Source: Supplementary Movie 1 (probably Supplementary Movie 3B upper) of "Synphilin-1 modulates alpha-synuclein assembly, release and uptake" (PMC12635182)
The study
The authors co-express alpha-synuclein, a protein that aggregates in Parkinson's disease, with its binding partner synphilin-1 in cultured human HEK 293 cells, as a model for studying protein inclusions without fixation or antibody staining.

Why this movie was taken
It is part of the live-imaging description of the bright bodies in these cells, probably without drug treatment (another movie in the set uses cycloheximide). Each protein carries one half of the fluorescent protein Venus (VN-Sph1 and aSyn-VC). Green appears where the two halves come together, so it reports synphilin-1 and alpha-synuclein in close association; either protein alone is not visible. Single-panel confocal time-lapse, 12 frames, with no other marker. The frame interval is not stated and no clock is printed. Scale bar 5 µm.

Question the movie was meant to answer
How do the green bodies behave over time in living cells: do their number, size, shape or position change, or do they stay the same?

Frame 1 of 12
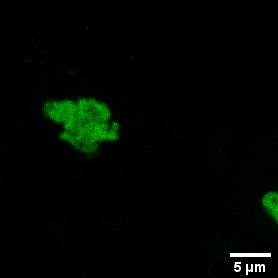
Two proteins are meeting inside living HEK 293 cells: alpha-synuclein, a small, natively disordered protein abundant at presynaptic terminals, and synphilin-1, a binding partner that forms inclusions by itself when overexpressed in these cells [PMC3527391]. Each carries half of Venus, so fluorescence reports molecules held close enough for the halves to fold together. Because complementation of GFP-family halves is essentially irreversible [PMC6597557], the tag may itself stabilise the pair, and dispersal of a body would not be reported simply as loss of binding. The movie asks whether these inclusions behave like fluid, merging bodies or like fixed deposits.

At the start, the cell already holds a large assembly of unknown age. Nearly all detectable complex sits in one lobed mass about 9 by 7 µm, with almost no signal in the surrounding cytoplasm, so paired protein is strongly concentrated here. Its knobbly outline, with rounded lobes and a small side projection, suggests either several smaller bodies that clustered without relaxing into a sphere, as a freely flowing droplet would tend to do, or one folded, tube-like body. One lobe has a dimmer centre, as does a second inclusion nearby, probably in another cell; the complex may be sparser there, or other material may be enclosed. No membrane or nuclear marker settles its exact location.

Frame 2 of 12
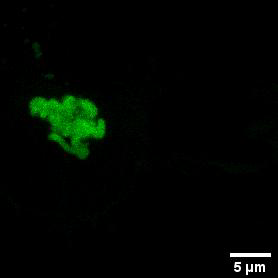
The inclusion travels as a unit and largely keeps its architecture. It shifts about 1.5 µm while the same main lobes and side projection stay recognisable, so paired synphilin-1 and alpha-synuclein remain in one cohesive cluster. The neighbouring inclusion leaves view rather than shifting the same way, so uniform stage drift alone cannot explain both changes. The cells or their contents probably moved, by crawling or cytoskeletal forces, or the inclusion left the focal plane.

Within the cluster, the lobes now stand out more distinctly, and a gap separates part of a thin lower strand from the main body. The subunits may be flexing or rotating against one another, but a slightly different optical section through a three-dimensional cluster would look similar. Nothing rounds up or fuses, which fits a cohesive, slowly relaxing material better than a freely flowing droplet, though the unknown frame interval limits that inference. Faint small bodies nearby are clearer than before; they could be minor assemblies entering focus, so new formation is not established.

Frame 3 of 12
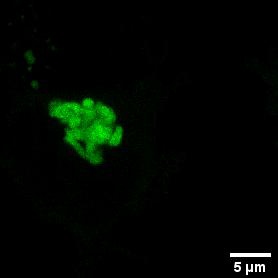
The inclusion stays one cohesive assembly while its parts shift slightly against each other. The cluster moves about 2 µm further with its overall span nearly unchanged, at roughly 9 by 8 µm, and most lobes can be matched one to one. The small bodies nearby, if they are the same ones, move the opposite way and end up farther from it. This strengthens the case for real movement within or between cells over stage drift, probably driven by cytoskeletal forces or cell shape change.

The subunits keep their identity. A rounded knob now stands out at the edge, a dark cleft sets off the side projection, and the upper end of the thin strand lies against the main body while the gap beneath it persists. That looks like loosely joined, individually stiff pieces pivoting, although tilt or refocusing could contribute. Touching lobes still do not round up together, and neither fusion nor a clean break is established. The slightly stronger signal may reflect better focus rather than new pairing.

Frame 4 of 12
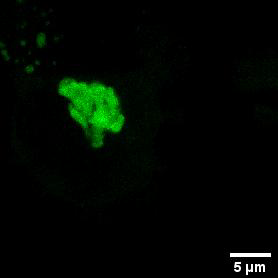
The inclusion turns slightly and narrows without losing its parts. It rotates by about 10°, while its length barely changes (about 3% shorter) and its short axis shrinks from about 6.8 to 6.2 µm. The rounded edge knob no longer stands apart, and the cleft beside the side projection has largely closed. Yet narrow dark slits remain between lobes, and the thin strand and lower stub still protrude. Full liquid fusion should erase such seams and round the outline, so pieces pressing together or rotating fit better. Because the stub also dims, tilt out of the optical section could explain much of this.

The cluster moves another 2.4 µm or so, and this time the small bodies, if correctly matched, shift broadly the same way. The earlier case against stage drift is therefore weaker for this step, although the bodies' spacing also changes, so some independent motion probably remains. A very faint cytoplasmic rim, barely traceable before, now shows that the cluster lies at the edge of a large dark region of its cell. More faint bodies are visible beyond it. These may have entered the field or focus; neither new assembly nor shedding from the cluster is shown.

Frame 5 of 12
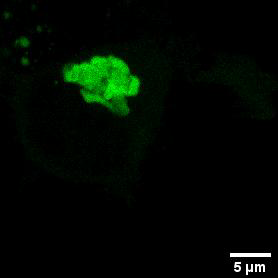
The inclusion turns almost as a rigid body. It moves about 3.5 µm and rotates roughly 25°, reversing the smaller turns of the last two intervals: the end lobe, edge knob, thin strand and dim stub all swing by a similar angle while their spacing barely changes. Torque from the cytoskeleton, or the whole cell turning, probably drives this. The cleft beside the knob and the slit above the strand have reopened, so the narrowing in the last note was transient and probably tilt or pivoting, not the start of fusion. The lobes behave like stiff, adhering pieces. The small bodies, if correctly matched, move away from the cluster, which again argues against stage drift alone.

The faint rim is clearer and outlines a dark, rounded region about 12 µm across with the inclusion at its edge. This is probably the nucleus within thin cytoplasm, suggesting a juxtanuclear position like that of the perinuclear aggresomes described for synphilin-1 in HEK 293 cells [PMC3527391]. The rim may be a small dispersed pool of paired protein, or autofluorescence.

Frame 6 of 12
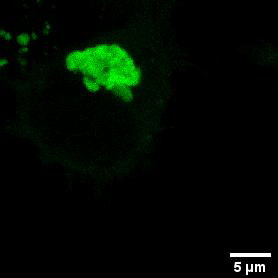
The inclusion stays in its pocket beside the dark, probably nuclear, region while the cell around it moves. The cluster shifts about 1.5 µm with little further rotation, and the faint rim on the far side of that region shifts the same general way by a little less. That favours the cell body carrying its inclusion along over the inclusion being transported through the cytoplasm.

Within the cluster, the middle of the thin strand disappears, leaving a rounded knob on one side and the dim stub on the other, while the cleft beside the edge knob closes again. The strand could have broken, but slight tilt out of the optical section would do the same. The cleft has already closed and reopened once, so its closure is not evidence of fusion. The central dark pocket persists and overall span is almost unchanged, as expected of a slowly relaxing assembly.

More small bodies are visible nearby, some at the field edge, so they may simply have entered view.

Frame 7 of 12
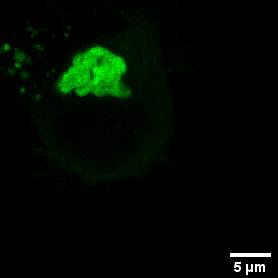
The inclusion swings about 30° as a largely coherent body, and now seems to move against the cell body instead of with it. The end lobe, opposite edge lobe and dim stub turn together at nearly constant spacing, but the small knob swings in close to the end lobe and the gap above it closes, so the piece probably pivots on a stiffer core. The cluster's centre shifts about 1.5 µm, mostly sideways, while the faint cell body moves nearly 1 µm with its sideways part the other way; the cluster ends up about 2 µm nearer one flank of its cell. That weakens the last note's idea of passive carriage; cytoskeletal forces or a turning nucleus could rotate the inclusion.

Its lobes now line up along a nearly straight edge facing the dark, probably nuclear, region, as if lying against its surface. The central pocket becomes a slit and a second pocket appears, so the seams still do not heal; a changed optical section could contribute. The nearby small bodies are rearranged too much to match individually, so neither fragmentation nor new assembly is established.

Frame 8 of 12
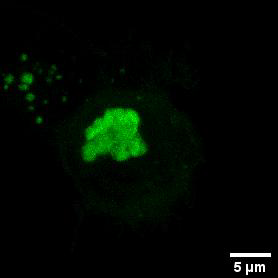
The inclusion and its cell make the largest joint move so far, and the inclusion also moves inward within the cell. The cluster shifts nearly 8 µm and the faint cell body 5 to 6 µm in the same general direction. The small bodies shift broadly that way too, apparently by less, so stage drift may contribute but does not explain everything. The opposed motion in the last note was therefore brief. The excess carries the inclusion about 3 µm away from the rim it had been close to, toward the dark, probably nuclear, region; the visible dark area shrinks to less than half, as if the inclusion now covers or displaces part of it. The cell also changes from a drawn-out to a rounder outline, which could push its contents.

The cluster stays whole, spanning about 9 by 6.5 µm, but its straight edge is replaced by a deep notch between lobes, so it was not a stable flat contact with the nucleus. The earlier slits give way to a dimmer centre and a new small pocket. Pivoting lobes or a different optical section could do this; healing into one fluid body is unlikely with the outline still lobed.

The small bodies lie outside this cell's faint outline, so they probably belong to a neighbour and were not shed by the cluster.

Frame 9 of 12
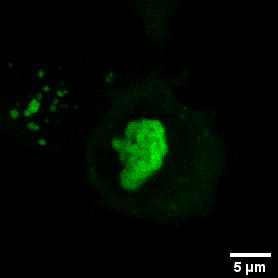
The inclusion changes the view it presents more than in any earlier interval, probably by tumbling out of plane or flexing, while staying one assembly. It remains about 9 by 7 µm, but its long axis has swung by some tens of degrees, about 50° at most in so compact an outline. No single in-plane turn lines up its lobes well, unlike the earlier swings. The deep notch and the darkest pocket of the cell now both lie to one side of the cluster instead of below it, as if they had swung round together, but a changed optical section is also possible. A knob, a blunt end lobe and a small pocket keep the outline irregular; the cluster does not relax toward a sphere.

The cluster's centre shifts nearly 4 µm and the cell about 3 µm, so the inclusion moves nearly 2 µm further across its cell and now sits close to the middle. The neighbour's small bodies move in another direction, so stage drift is not the whole cause. The largest of them looks longer and larger than before, which could be two bodies joining or one coming into focus.

Faint cytoplasm surrounds the cluster more completely, with a dark margin between them. This weakens the earlier nuclear-edge reading: the dark zone could be nucleus or signal-poor cytoplasm. The clearer cytoplasmic signal may be focus, so release from the inclusion is not shown.

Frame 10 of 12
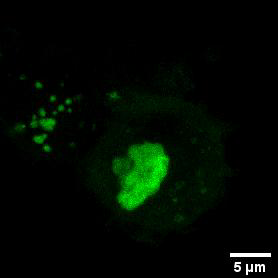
The inclusion keeps its orientation this time but moves toward the opposite side of its cell, while one side lobe changes. The upper lobe and blunt lower lobe can both be matched, and the cluster still spans about 9 by 6.5 µm, so the large change of the last interval has stopped. The side knob now appears as a broader, dimmer, rounded lobe about 2 µm across, set off by a dark cleft where the small pocket was. It has probably pivoted or tilted, bringing a different section of the same piece into focus. It remains joined below, so it is neither a new bud nor a detached fragment.

The cluster moves nearly 3 µm but the cell only about 1 µm, so some 2 µm of this is movement within the cell. The neighbour's largest body moves about as far as the cluster and most others less, so shared drift may add to this step.

Faint cytoplasm now fills the dark pocket beside the notch, while a dark zone about 8 µm wide has opened on the cluster's other side, where the inclusion lay earlier. The nucleus and inclusion may thus be exchanging places, by nuclear rotation or the cell turning over, though no nuclear marker confirms it. Faint specks and small rings in the cytoplasm could be minor assemblies or autofluorescent vesicles; shedding is not shown.

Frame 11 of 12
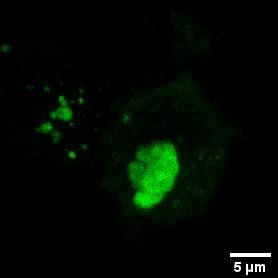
The inclusion folds in on itself a little while its cell reshapes around it. The side lobe, probably the same piece that looked dim and set apart before, now lies against the main body and shines brighter. Its cleft shrinks to a small dark pocket, and the outline becomes smoother, although width and length each fall by only about 0.2 to 0.3 µm. Pivoting inward or tilting into the optical section fits better than fusion, because the pocket persists and new notches mark off the blunt lower lobe and an upper shoulder. As earlier clefts have closed and reopened, this one may not stay shut.

The cluster moves about 1.5 µm, sitting nearer the cell edge it was approaching; the dark, possibly nuclear, zone persists on its other side. The faint cell outline turns angular, drawn toward another faint patch that is probably a neighbour, so cell-shape forces may be pushing the inclusion.

In the neighbour, the largest small body looks bigger and rounder, with smaller ones touching it, but several others cannot be matched. Contact or merging is possible; neither is established.

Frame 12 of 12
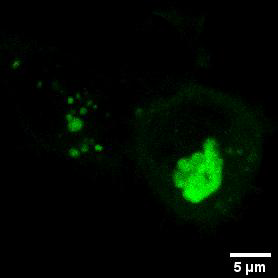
The inclusion changes outline again as its cell becomes rounder: it pushes out a finger but covers less area. A blunt finger about 1.7 µm wide now projects roughly 2 µm from one end, and separate knobs line the opposite shoulder, so the smooth outline of the last note did not last. The old pocket is no longer evident, while another appears on the other side. The finger is probably an existing lobe that has swung outward or entered focus; growth by new pairing is not shown. The footprint falls by about 12% to near 8 by 6 µm while average brightness rises about 16%, leaving total signal almost the same, so the material has either packed more closely or turned to lie deeper along the viewing axis.

The cluster moves 5.6 µm and its cell about 4 µm the same way, but the neighbour's largest body only about 2 µm, so drift alone is insufficient. The dark zone beside the finger is clearer, framed by cytoplasm, which makes a juxtanuclear position plausible, though still unmarked.

In the neighbour, the largest body stays round with a small one touching it; merging remains unproven. Across the movie, the main inclusion persists, repeatedly rearranging and crossing from one side of its cell to the other, without rounding into one droplet or dispersing, as expected of cohesive, slowly relaxing material.

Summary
Synphilin-1 and alpha-synuclein gather into a dense inclusion in one HEK 293 cell, where paired molecules let the Venus halves fold together. No clock or interval is given, so times are frame numbers. The cell already held a lobed mass about 9 by 7 µm at frame 1, so its formation was not seen. Through frames 2–6 it moved and turned while most lobes stayed recognisable, and clefts closed and reopened. It swung about 25° by frame 5 and 30° by frame 7, moved nearly 8 µm by frame 8, mostly with its cell, and changed aspect strongly by frame 9, probably by tumbling or flexing. Between frames 7 and 12 it also crossed its cell, from about 4 to 11 µm from one rim, while a dark, probably nuclear, zone disappeared on one side of it and opened on the other. Through frames 10–12 its lobes shifted, folded in and left a blunt finger on a smaller, brighter mass. The mass never rounded up or dispersed. Stiff, adhering pieces moved by cytoskeletal forces, nuclear rotation and cell shape change would explain this. A faint cytoplasmic signal, traceable by frames 3–4, became clearer up to frame 9, and a probable neighbour held many small bodies, but focus changes could contribute to both.

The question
The movie answers partly. The main inclusion persists in all 12 frames as one cohesive body of similar span (about 8–10 µm, smallest at frame 12), while its position, orientation and outline change repeatedly. Position changes most at frame 8 and orientation or aspect at frames 5, 7 and 9. Lobes rearrange at frames 3–4 and 8–12, without proven fusion or splitting. Number is not settled: more small bodies are visible in the neighbour from frame 2 onward, but they may have entered the field or focus. Its largest body looks about twice as large in area at frame 9, elongated, then rounder at frames 11–12; that would fit two bodies merging, but the event itself is not resolved. In another recording of the same set, separate round bodies visibly join a larger mass, so merging can be seen with this reporter. The strand-like, knobbly mass here resembles what the supplement calls a tubular inclusion, so this file may be the companion movie (3B lower) instead. With a single optical section and an unknown interval, neither volume changes nor rates can be measured; the mass's signal rose by about half up to frame 6 and then partly fell, which focus could cause.

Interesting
1. Lobed and rounded bodies coexist: the main inclusion stays knobbly, while the neighbour's largest body looks round at frames 11–12. The bodies may differ in age, expression level or fluidity, although small bodies look rounder near the resolution limit. Confidence is low to moderate. Photobleaching recovery and fast z-stacks of both types would test it.

2. The inclusion turns within its cell, once apparently against the cell's movement (frame 7), and ends on the opposite side of it. Microtubules, actin, a rotating nucleus or the whole cell turning over could do this. I am fairly sure it reorients and changes sides, but unsure of the cause. Nuclear and membrane markers, with nocodazole or latrunculin treatment, would separate these.

3. Dim pockets and slits recur within the inclusion (frames 1, 4, 7, 9 and 12). They could be gaps between pieces, trapped vesicles or organelles, or regions holding only one unpaired protein. I am confident they are signal-poor, but not of their content. Correlative electron microscopy, membrane dyes and separate full-length tags on each protein would tell.

